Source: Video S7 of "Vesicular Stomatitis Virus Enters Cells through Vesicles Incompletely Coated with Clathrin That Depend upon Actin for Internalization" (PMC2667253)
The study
The authors film single fluorescent VSV particles on live BSC-1 cells expressing fluorescently tagged clathrin together with another tagged protein, and compare clathrin structures with and without virus.

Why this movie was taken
It belongs to a set looking at actin-related proteins; here the protein is Arp3, an actin nucleation factor. The BSC-1 cell expresses tomato-clathrin light chain (tom-LCa, red) and human arp3-eGFP (green); VSV is labelled with Alexa Fluor 647 (blue). No drug treatment is mentioned. Left panel: overlay of the three channels. Right panel: arp3 fluorescence alone, in grey. A circle marks the position of the virion of interest in both panels, though it may not be present in every frame. Spinning disc confocal, 37 °C. The printed clock runs from 00:00:00 to 00:04:32 over 69 frames, so about 4 s per frame; playback is 10 times real time. No scale bar is given.

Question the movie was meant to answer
Does the Arp3 signal at the position of the virus particle change over time, and if so, how does it relate to the clathrin and virus signals there?

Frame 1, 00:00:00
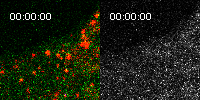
The cell is running routine clathrin-mediated endocytosis near its margin, with no marked virion yet and no clear Arp3 focus. Clathrin triskelia, reported by tom-LCa, assemble with adaptors on the plasma membrane into coats that bend it inward, and dynamin then cuts the neck to release a vesicle. Arp3 belongs to the Arp2/3 complex, which, when activated by factors such as N-WASP, nucleates branched actin filaments that can push on membrane. In other work, many small pits in mammalian cells finish without needing actin, while larger or mechanically loaded ones often recruit it late. VSV, a bullet about 180 nm long and 70 nm wide, is bulky cargo for a coat, so the test is whether Arp3 gathers at the virus, and when relative to clathrin.

Here clathrin sits in separate spots, probably individual pits or endosomal coats, and in larger patches near the cell edge that could be clustered pits or flat plaques. Arp3 is spread through the cytoplasm as a grainy haze that falls off outside the cell, consistent with a mostly soluble, unrecruited pool; its bright specks are close to noise. A few faint virus-channel pixels, one at a clathrin spot deeper in the cell, are too weak to call a bound particle.

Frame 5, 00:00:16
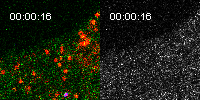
A VSV particle now appears to be associated with a clathrin-containing structure deeper in the cell, with weak Arp3 over the pair. The faint virus signal I discounted at time zero now looks real: it stays at the same clathrin spot and strengthens from about 8 s. Each virion carries a fixed amount of Alexa dye, so the gain probably means the particle moved into better focus, not that virus accumulated. Arp3 over it reaches about twice the local haze from 8 to 16 s while clathrin is strong; this could be actin joining a coated virion, although a few virus-free coats carry as much. The overlap could be a late pit under a bound virion or an endosome carrying clathrin; its arrival was not seen, and no circle marks it as the virion of interest.

Most other clathrin spots persist, as expected for coats that take tens of seconds to mature, while the patches near the margin only change outline. One marginal, virus-free clathrin spot gathers a distinct Arp3 focus at 4 s that weakens by 8 to 12 s and is gone by 16 s, so Arp2/3 can visit a coat without virus.

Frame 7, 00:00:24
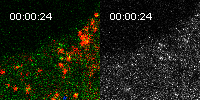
The VSV particle deeper in the cell has lost its clathrin, and the weak Arp3 over it has gone too. Clathrin overlaps it at 16 s, but by 20 s only virus signal remains, and by 24 s the particle has shifted slightly inward. Loss within one interval fits rapid uncoating after scission, which auxilin and Hsc70 drive in other work (PMC4436892), and weak Arp3 just beforehand would suit late actin. However, the short displacement doesn't prove entry, and separation from a clathrin-bearing endosome or a focus change could look similar. With no circle, this is probably not the virion of interest.

Virus-free clathrin structures nearer the margin also hint at Arp2/3 recruitment. Arp3 brightens over one spot at 20 s, and by 24 s small clusters lie on or beside several neighbours. At one small spot, Arp3 becomes prominent as clathrin weakens, as expected if branched actin assembles late to help the coated membrane bud inward. These signals are noisy and brief. Two nearby clathrin spots vanish by 20 s; one is the spot that had shown Arp3 at 4 s, the other had no clear Arp3, so either could have finished or aborted.

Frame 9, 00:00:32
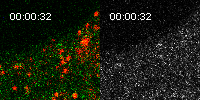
The cell's Arp3 recruitment near the margin is not sustained. Most of the small clusters seen at 24 s are gone by 28 s, while many of the clathrin structures beside them remain. Only one weak cluster, on the marginal side of a clathrin spot, is back in nearly the same place at 32 s, so it could be a small patch of branched actin beside a coat, or cortical actin unrelated to it. The late-actin reading I gave one small spot at 24 s now looks weak: its Arp3 faded without a clear end to the coat, and clathrin is again bright close by, though a neighbouring spot may have shifted there.

The VSV particle deeper in the cell is lost by 28 s, probably having moved out of focus or out of the field, so its fate stays open. The large marginal clathrin patch now separates into a compact core and discrete spots, which could reflect coat turnover or small membrane movements.

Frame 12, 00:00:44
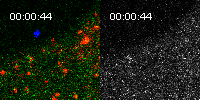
A VSV particle has reached the focal plane just beyond the cell's visible margin, with no clathrin or Arp3 gathered at it. It is absent at 40 s and bright at 44 s, so it probably diffused in through the medium rather than being released by the cell. It could have settled on the glass or on a lamella too thin to show, and is not yet circled, but it is a better candidate for the virion of interest than the earlier, deeper particle.

Inside the cell, a virus-free clathrin spot near the margin gives the most compact Arp3 focus so far. It forms on the spot's inward side at 36 s, weakens at 40 s and is gone by 44 s, when the clathrin has also largely faded. This partly revives the late-actin idea, with Arp2/3 perhaps aiding the last step of budding, though scission isn't resolved. Another marginal clathrin spot gains adjacent Arp3 at 40 s that is stronger still at 44 s while its clathrin persists, and the patch of Arp3 seen at the margin at 24 and 32 s returns at 40 s with little clathrin. Arp2/3 therefore gathers here without virus, both beside coats and probably in the cortex.

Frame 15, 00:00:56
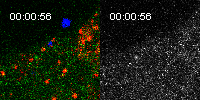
A VSV particle has now attached, or come very close, to the cell margin, and it is the best candidate so far for the virion of interest. It appears at 52 s beside a clathrin spot and is in nearly the same place at 56 s, as expected if the viral glycoprotein has bound the surface. That clathrin was already there at 44 s and is weaker by 56 s, so the virus did not trigger this coat and may simply have landed next to it. No Arp3 focus lies at the particle.

The virion seen beyond the margin at 44 s is gone by 48 s, so it had not settled there. It could be the one now bound, but 4 s gaps cannot show this. Another, brighter particle outside at 56 s may be an aggregate.

Arp3 forms a compact, virus-free focus near the margin at 52 s that persists at 56 s. It sits beside a clathrin spot rather than on it, so it could mark cortical or vesicle-associated actin instead of a pit.

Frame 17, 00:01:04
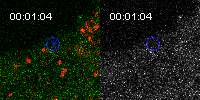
A VSV particle is now at the cell margin and circled as the virion of interest, with neither a clathrin coat nor an Arp3 focus under it. The circle gives the baseline for the test: contact comes first, and any recruitment has yet to begin. My claim that the virion had attached by 56 s now looks too strong. That site is empty at 60 s, when a particle lies further along the margin, and at 64 s the circled one is back near the first site. This could be one loosely held particle exploring the surface or several passing ones. The bright particle outside is also gone by 60 s, so it was drifting in the medium.

The clathrin spot next to the landing site has faded out by 64 s, so any coat that now forms there would probably be new. Elsewhere, the virus-free Arp3 focus weakens at 60 s and is lost by 64 s, while the neighbouring clathrin persists, which argues against it marking that coat's scission.

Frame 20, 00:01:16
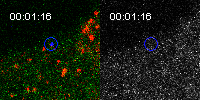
The VSV particle now stays at the cell margin through four consecutive frames, which makes genuine attachment more likely than it was at 64 s. It is still loosely held: it steps inward at 68 s and is back near the edge by 72 s, while neighbouring clathrin spots barely move, so the virion itself moved rather than the cell. That would fit a particle sliding on mobile receptors or tethered by few contacts.

No Arp3 focus forms at the virus. A few weak clathrin pixels touch its inner side at 76 s; this could be a coat starting, but it is no stronger than noise. A distinct clathrin spot just outside the circle, which I left out at 64 s, persists throughout and must not be mistaken for recruitment.

Deeper in the cell, a virus-free clathrin spot grows from barely detectable at 68 s to bright at 76 s without visible Arp3. This is probably a new pit assembling, which would suggest early coat growth needs little Arp2/3, although a structure moving into focus would look similar.

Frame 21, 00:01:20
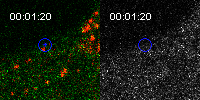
The VSV particle is still mobile on or very near the cell surface, and its movement has brought it beside clathrin that was already there. It shifts along the margin by about half the circle's width, while the clathrin spot just outside the circle at 76 s barely moves. That spot now lies inside the circle because the virion approached it, so this is not new coat assembly. The two signals sit side by side with little overlap, and capture by this coat remains possible but unshown. The faint clathrin at the virion at 76 s did not travel with it, which argues against a coat having started there. No Arp3 focus forms at either partner.

Deeper in the cell, one virus-free clathrin spot disappears without clear Arp3, through completion, abortion or loss of focus. Another, the spot that had just grown, dims sharply, but a drop in a single noisy frame is too little to call coat loss. A small spot nearby brightens with a few overlapping Arp3 pixels, still close to noise.

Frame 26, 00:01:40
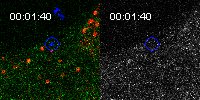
The VSV particle lingers beside the existing clathrin spot for about 16 s, then moves away, so this coat has not captured it. Between 1:20 and 1:36 the virion shifts only slightly, its signal next to the clathrin rather than on it (the apparent overlap lies mainly where the drawn circle crosses the spot). By 1:40 it has hopped more than half the circle's width along the margin, while the clathrin stays put. That fits a surface-bound particle still free to slide between weak contacts, and weakens the capture idea I left open at 1:20. A few clathrin pixels inward of its new site are too faint to call a coat, and no Arp3 focus forms at the virion.

A virus-free clathrin spot nearby gains compact Arp3 at 1:24, with weaker signal at 1:28 and 1:32, then carries it again at both 1:36 and 1:40 as its clathrin stays strong. Arp2/3 there comes and goes, but the second episode could be actin joining a late coat. Deeper in, the spot that dimmed at 1:20 is bright again by 1:24, so its coat persisted. A clathrin pair merges or loses one member by 1:28, then disappears by 1:32 with only weak Arp3 earlier.

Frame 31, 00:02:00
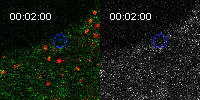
The VSV particle is still exploring the cell margin without being captured. My 1:40 statement that it had moved away was premature: by 1:44 it is back beside the same clathrin spot, stays through 1:48, withdraws by 1:52, then slides farther along the margin by 2:00. The clathrin barely moves, and weakens and loses its compact shape by 1:56–2:00. Repeated visits without travelling together favour chance encounters by a loosely held virion over coat binding. No Arp3 focus or convincing new coat forms at the virus; its dimmer signal at 2:00 probably reflects focus.

Just inward, two virus-free clathrin spots brighten from faint at 1:40 and persist, probably growing pits, with no sustained Arp3. The spot that carried Arp3 at 1:36–1:40 shifts toward the margin from 1:48, is much weaker by 1:52 and gone by 1:56, when a loose Arp3 cluster lies near its last position. That could be late actin assembly, but such mobility suits an endosome better than a fixed pit, and the cluster is no longer distinct by 2:00.

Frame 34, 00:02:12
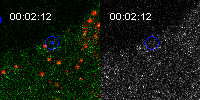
The VSV particle slides back along the cell margin toward the existing clathrin spot, covering roughly half the circle's width by 2:12, so it is still mobile and not held in a coat. Its signal sharpens, probably as it returns to focus. A few clathrin pixels overlap it at 2:04 and 2:08 but are gone by 2:12, so coat assembly has not taken hold.

The old clathrin spot stays put and is compact again by 2:12, so the weakening I noted at 2:00 was not coat disassembly. A loose Arp3 enrichment persists beside that spot, away from the virion, from 2:04; it probably reflects branched actin in the cortex. Arp3 specks along the virion's inward side at 2:08 fade by 2:12.

Deeper in, a virus-free clathrin spot brightens from faint at 2:00 and persists without a stable Arp3 focus, and its neighbour carries Arp3 only briefly, around 2:04.

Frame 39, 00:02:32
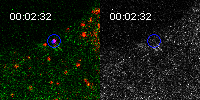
The VSV particle has probably been captured by a new clathrin coat. Clathrin overlaps the virion by 2:16, is present in every frame and has roughly doubled by 2:32, whereas earlier overlaps vanished within a frame or two. When the particle makes a clear shift by 2:20 the clathrin goes with it; the pair then almost stops, as expected if a growing pit traps a virion that had been sliding on the surface. The old clathrin spot remains separate beside it, so this coat was probably assembled at the virus rather than borrowed from that neighbour.

Arp3 has not yet joined in a sustained way. A small Arp3 speck coincides with the virion at 2:24 and 2:28 but is gone by 2:32. Looser Arp3 on the virion's inward side varies throughout, and could be cortical branched actin or an early association with the site.

Deeper in, two virus-free clathrin spots disappear by 2:20–2:24 without clear Arp3, through completion, abortion or loss of focus.

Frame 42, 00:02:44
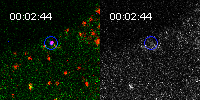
The VSV particle and its clathrin coat now behave as one unit, which strengthens the capture reading. Clathrin overlaps the virion in every frame and covers more of it by 2:40–2:44, as expected if the coat is still growing around bulky cargo. Together they creep about a fifth of the circle's width toward the old clathrin spot, which stays separate, so the virion no longer slides off its clathrin as it did earlier.

Arp3 has still not condensed at the virus. Specks flank the virion's inward side and the old spot, with at most a faint haze over the virion at 2:44, no clearer than cortical actin.

Deeper in, a virus-free clathrin spot does recruit Arp3, which builds from barely detectable at 2:32 to a compact focus by 2:44 while clathrin persists. Arp2/3 can therefore gather visibly on or beside clathrin in this cell, probably to nucleate branched actin, though whether this is a late pit or an endosome is unclear.

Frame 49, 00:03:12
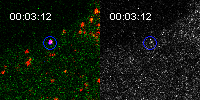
The VSV particle remains trapped in its clathrin coat, now for nearly a minute, and Arp3 may be starting to gather there. Virion and clathrin stay together and barely move. Clathrin lies slightly toward one side of the virion, perhaps because the coat encloses only part of this long particle, as in electron micrographs (PMC2947997), though so small an offset near the resolution limit is weak evidence. An Arp3 haze at 2:48 thins by 2:56, returns weakly at 3:00 and is back at background by 3:08, no more than an ordinary coat shows. Brighter specks overlap the particle at 3:12, too brief to call sustained recruitment.

The old clathrin spot fades out by 2:52 without moving into the virion, supporting a coat assembled at the virus. Deeper in, the virus-free clathrin spot that had gathered Arp3 loses most clathrin by 2:48 while weaker Arp3 lingers to 2:52, and both are gone by 2:56. That order favours a late pit finishing with actin over an endosome, although loss of focus remains possible. Another virus-free clathrin structure near the margin carries Arp3 at 2:56 and 3:08–3:12 before its clathrin has peaked, so Arp2/3 is not always late.

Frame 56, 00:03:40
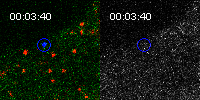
The cell has probably internalised the VSV particle, with a burst of Arp3 at the virus just before the clathrin coat comes off. Arp3 climbs from 3:12 through 3:16, forms a compact one-sided focus at 3:20, peaks at 3:24 at more than twice the surrounding haze, when clathrin is also brightest, and is a broader cluster at 3:28. It lies on the coated virion and outlasts the flickers at other coats and along the margin, so I now read it as recruitment. Branched actin is probably helping to draw in the membrane or close the neck around this bulky cargo. In other work VSV coats draw large bursts of cortactin, an Arp2/3 activator, in the same final phase, while virus-free pits show little (PMC2947997).

Clathrin drops sharply by 3:32 and is essentially gone by 3:36, about 80 s after it first overlapped the virion, and Arp3 fades with it. The virion and neighbouring clathrin spots stay visible, so focus loss is unlikely; rapid uncoating after scission fits best. By 3:40 the virion has moved nearly half the circle's width along the margin and slightly inward, as a freed vesicle could. Coat abortion and renewed surface sliding remain possible. An Arp3 speck at its inward side at 3:40 is no stronger than noise.

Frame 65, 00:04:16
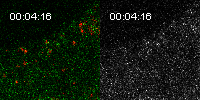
The uncoated VSV particle now probably travels into the cell, which makes uptake more likely than an aborted pit. At 3:44 it is still bright, nearly stationary and without a coat or clear Arp3 focus. By 3:48 it has left the margin, and a virus particle of much the same brightness and size lies about two circle widths away inside the cell, with no clathrin on it. By 3:52 that particle is a further two widths inward, at the edge of the field, where it is last seen at 3:56. Such long, same-direction steps are unlike the earlier sliding along the margin and suit a freed vesicle carried by motors, probably along microtubules. The circle stops at 3:44 and the gaps are 4 s, so a stray particle passing over the cell cannot be excluded.

From 4:00 a clathrin spot appears on and off near the virion's last marginal position, with no virus, probably a separate pit. Arp3 recurs in a loose patch on the margin about one circle width away, from 3:44 to 4:16, without clathrin or virus. This is probably cortical branched actin; being diffuse and away from the coat, it does not resemble the focus that formed on the virion at 3:20–3:28.

Several deeper clathrin spots fade while others appear, so coat turnover continues, though clathrin also dims across the whole cell, probably through bleaching.

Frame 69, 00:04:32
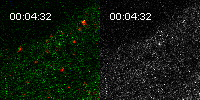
The cell keeps Arp3 enriched along the margin to the end of the movie while its virus-free clathrin spots come and go. The loose Arp3 patch beside the virion's former site is present in every frame, with its brightest part shifting and a small clathrin-poor focus at 4:32. That suits branched actin remodelling in the cortex, and confirms that Arp2/3 here needs no virus. Few clathrin spots remain bright deeper in, which probably owes more to bleaching of the tag than to a halt in coat assembly.

In the large clathrin patch farther along the margin, scattered signal gives way to a compact core by 4:24, with some Arp3 overlap through 4:32. This could be actin acting on a clustered coat, but a focus change may contribute. A bright virus particle or aggregate outside the cell at 4:28 is gone by 4:32, so it was drifting in the medium.

Overall, the virion gained clathrin first, then Arp3 in a burst that peaked with the coat at 3:24, lost both by 3:36, and probably moved inward from 3:48. That order fits actin helping late in uptake, but one event without a block of Arp2/3 cannot show that Arp3 was required.

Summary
The cell builds clathrin coats to bend membrane inward, while Arp2/3 can nucleate branched actin that helps draw in bulky cargo. Ordinary coats turn over throughout the movie, most without a clear Arp3 focus. VSV particles drift through the medium, and one is circled at the margin at 1:04. Until about 2:12 it slides along the surface, repeatedly approaching an existing clathrin spot without staying. Clathrin overlaps it by 2:16, moves with it at 2:20 and then grows as the virion nearly stops, probably trapped by a new coat. Arp3 there stays close to the level of ordinary coats until a burst from 3:12 to 3:32 that peaks at 3:24, together with clathrin. Clathrin drops by 3:32 and is essentially gone by 3:36, about 80 s after first overlap, and Arp3 fades with it. The virion shifts by 3:40, leaves the margin by 3:48, and a matching virus particle then moves rapidly inward to the edge of the field. Uptake, uncoating and inward transport fit best, but scission was not seen directly.

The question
Yes, for this virion. While it is mobile and clathrin-free (for example 1:40), no Arp3 focus forms. Clathrin comes first, from 2:16, and for almost a minute Arp3 over the coated virion only flickers (2:24–2:28, 2:48). It then climbs from 3:12, forms a one-sided focus at 3:20, peaks at 3:24 at more than twice the surrounding haze, and spreads into a cluster at 3:28. Both signals fade by 3:36 with virus still visible. The burst sits on the virion and is more sustained than Arp3 at virus-free coats here. The order virus, clathrin, then late Arp3 fits actin assisting the end of uptake, as cortactin bursts at VSV coats suggest in other work (PMC2947997). One event cannot show that Arp3 is required.

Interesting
1. The virion visited an existing clathrin spot repeatedly (1:20–2:12), yet was caught by a separate coat from 2:16. In other work VSV is likewise caught by clathrin that starts close to the particle, whereas dengue virus diffuses into existing structures (PMC2947997). Contact may favour local coat initiation. Confidence is moderate. Faster tracking of many virions, compared with randomised clathrin positions, would test this.

2. A virus-free clathrin spot deeper in the cell gathered Arp3 (2:32–2:44), lost most clathrin by 2:48 with Arp3 lingering to 2:52, and was gone by 2:56. Some pits may use late actin without virus, perhaps under higher tension or with larger cargo. Confidence is low to moderate. TIRF imaging with a dynamin marker, with and without an Arp2/3 inhibitor such as CK-666, would test it.

3. A second virion, deeper in the cell and never circled, carried clathrin and weak Arp3 at 8–16 s and lost both by 20 s while the virus stayed visible. This may be the end of another uptake event with the same order. Confidence is low, because its start was not seen and a few virus-free coats show as much Arp3. Aligning many virions to the moment of clathrin loss would test it.

